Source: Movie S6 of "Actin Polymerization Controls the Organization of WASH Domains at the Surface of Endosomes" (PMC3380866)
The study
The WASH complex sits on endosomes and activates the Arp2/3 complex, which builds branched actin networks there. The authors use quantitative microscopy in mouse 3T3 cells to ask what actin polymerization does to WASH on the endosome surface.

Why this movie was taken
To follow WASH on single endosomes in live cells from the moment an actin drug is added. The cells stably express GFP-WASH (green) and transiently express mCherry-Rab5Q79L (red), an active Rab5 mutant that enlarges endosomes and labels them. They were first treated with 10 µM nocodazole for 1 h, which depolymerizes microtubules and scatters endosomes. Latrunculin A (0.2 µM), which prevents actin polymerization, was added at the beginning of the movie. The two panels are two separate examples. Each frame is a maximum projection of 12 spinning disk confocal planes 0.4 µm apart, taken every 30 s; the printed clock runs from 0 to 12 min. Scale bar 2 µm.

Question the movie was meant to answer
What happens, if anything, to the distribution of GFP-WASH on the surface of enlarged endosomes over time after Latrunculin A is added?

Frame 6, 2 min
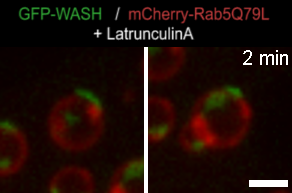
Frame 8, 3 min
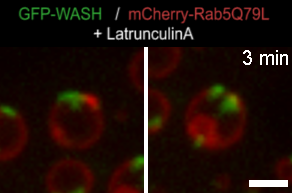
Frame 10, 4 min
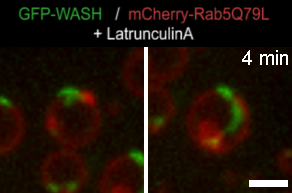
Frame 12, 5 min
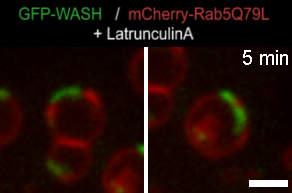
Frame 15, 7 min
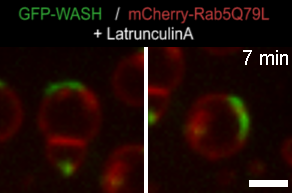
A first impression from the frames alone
Endosomes dock with their WASH domains facing away from the contact. When the partner docks (frames 10-11), its WASH is at its far pole and the first endosome's WASH is at the opposite end. The small vesicle that meets the second endosome carries WASH on its far side in frame 5, and the later neighbour's two patches also face away from its contact. On the second endosome, WASH is mostly away from the contact too, though one patch lies fairly near it in frame 5. The partner's arrangement exists before docking, so contact did not simply push WASH aside. Inference: WASH and its residual actin or bound cargo machinery may shield membrane from tethering, giving each endosome a docking face and a sorting face. With few contacts, chance is possible.

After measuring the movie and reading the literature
Endosome contacts mostly, not always, avoid WASH patches
In one latrunculin-treated cell, only one of three endosome contacts had the WASH patches of both partners pointing away, and one vesicle's patch faced its partner 30 seconds before touching, so a separate docking face is not established.

Do endosomes dock with their WASH-covered membrane turned away? In this movie both partners do so in one of three contacts, all in one cell. The tests that could establish a rule (many events in 3D, no latrunculin, WASH depletion) cannot be run on these files, and the one independent test possible came out against a strong bias.

The two panels must first be joined. They are presented as two examples, but from frame 4 to 25 they are overlapping crops of one cell, each following its own endosome (correlation 1.00). The doublet at the edge of the right panel is the one in the left panel.

What is seen: partner P and first endosome E1 stand back to back in frames 9 and 10, before and at contact. Neighbour N points its WASH away, but E1's crescent lies sideways to N, its edge 41-46 degrees from the contact. Second endosome E2 has WASH about 19 degrees from where vesicle V touches. V points away in frame 5 but faced E2 in frame 4, 30 seconds earlier. So orientation before docking holds for P, not for V.

At contact 4 of 6 faces point away, before contact 3 of 6; by chance p is 0.10 and 0.32, and one back-to-back pair in three has p 0.30. A mean-cosine rotation test gives p about 0.008 at contact and 0.11 before it, on a pattern already chosen by eye with E1 used twice. In Movie S4, 13 touching directions average +0.09 +/- 0.21; the same measurement returns -0.64 to -0.81 when patches are painted facing away. S4 differs in marker, dose and endosome size, so it does not exclude a weak bias here.

The best reading is chance (about 65%): latrunculin merges WASH into one crescent, most membrane is bare, and mobile domains end at varied angles. A Rab5-rich docking site is a rival: N lands within 25 degrees of E1's earlier Rab5 patch and V at E2's, but P does not. Fig S4B holds one fixed, joined latrunculin pair with WASH off the bridge, which favours a bias, and an untreated group with a WASH spot between neighbours, which does not. Shielding by WASH is untested.

The source passages and figures read do not discuss contacts. The nearest paper shows actin excluded from docking sites with actin and Arp3 gathering opposite during fusion, a redistribution not seen in cytochalasin. WASH-positive patches on the Coxiella vacuole instead favour fusion. What remains new is one clean WASH pair under latrunculin.

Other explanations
1. Real docking bias towards non-WASH, perhaps Rab5-rich membrane (about 20%). For: contact-frame statistics; 2 of 3 contacts begin at or within about 25 deg of an existing Rab5 peak on one partner; one fixed latrunculin pair in Fig S4B joined by a Rab5-positive bridge has WASH off the bridge. Against: P/E1 is not at a Rab5 peak; E2 has WASH near the contact; S4; WASH-positive actin patches on the Coxiella vacuole are preferred fusion sites.
2. Rotation or WASH movement at contact (about 15%). For: V, frames 4-5. Against: P and E1 already oriented in frame 9. 30 s steps cannot separate rotation, sliding or height change.
3. Projection or cropping: possible for E2 and N, unlikely for P/E1.
Untested, not possible with these files: many docking events in 3D at fast intervals; no latrunculin; WASH depletion. The shielding mechanism is therefore wholly untested. Bright contact lines may simply be two membranes (inference).

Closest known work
Nearest: PMC11498936 (opened; mouse visceral endoderm late endosomes). Same: in homotypic fusion EGFP-actin spots are excluded from the docking site and actin and Arp3 gather at the opposite ends; regions scored from predocking on, n=5. Different: actin and Arp3, not WASH; distal build-up comes in rounding after fusion; the drastic redistribution is not seen in cytochalasin D. Left as new: only WASH orientation, under latrunculin, in one clean pair.
PMC5927470 (opened): opposite case, actin patches carrying WASH and retromer are preferred fusion sites on the Coxiella vacuole.
PMC6028553 (opened): WASH and HRS in adjacent domains; no docking orientation in passages read.
PMC8654373 (search opening only): dense F-actin impedes early endosome fusion.
PMC3380866 (source, opened): domains, not contacts.

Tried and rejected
First circle fit undersized the endosomes, replaced. Frames 1-3 could not be registered between panels (correlation 0.41-0.55), so close approaches there were not used. A fourth event was rejected because it is the same doublet in both crops. Movie S4, at first a null without a control, was given a painted control: strong bias excluded within the control's assumptions, weak bias not.

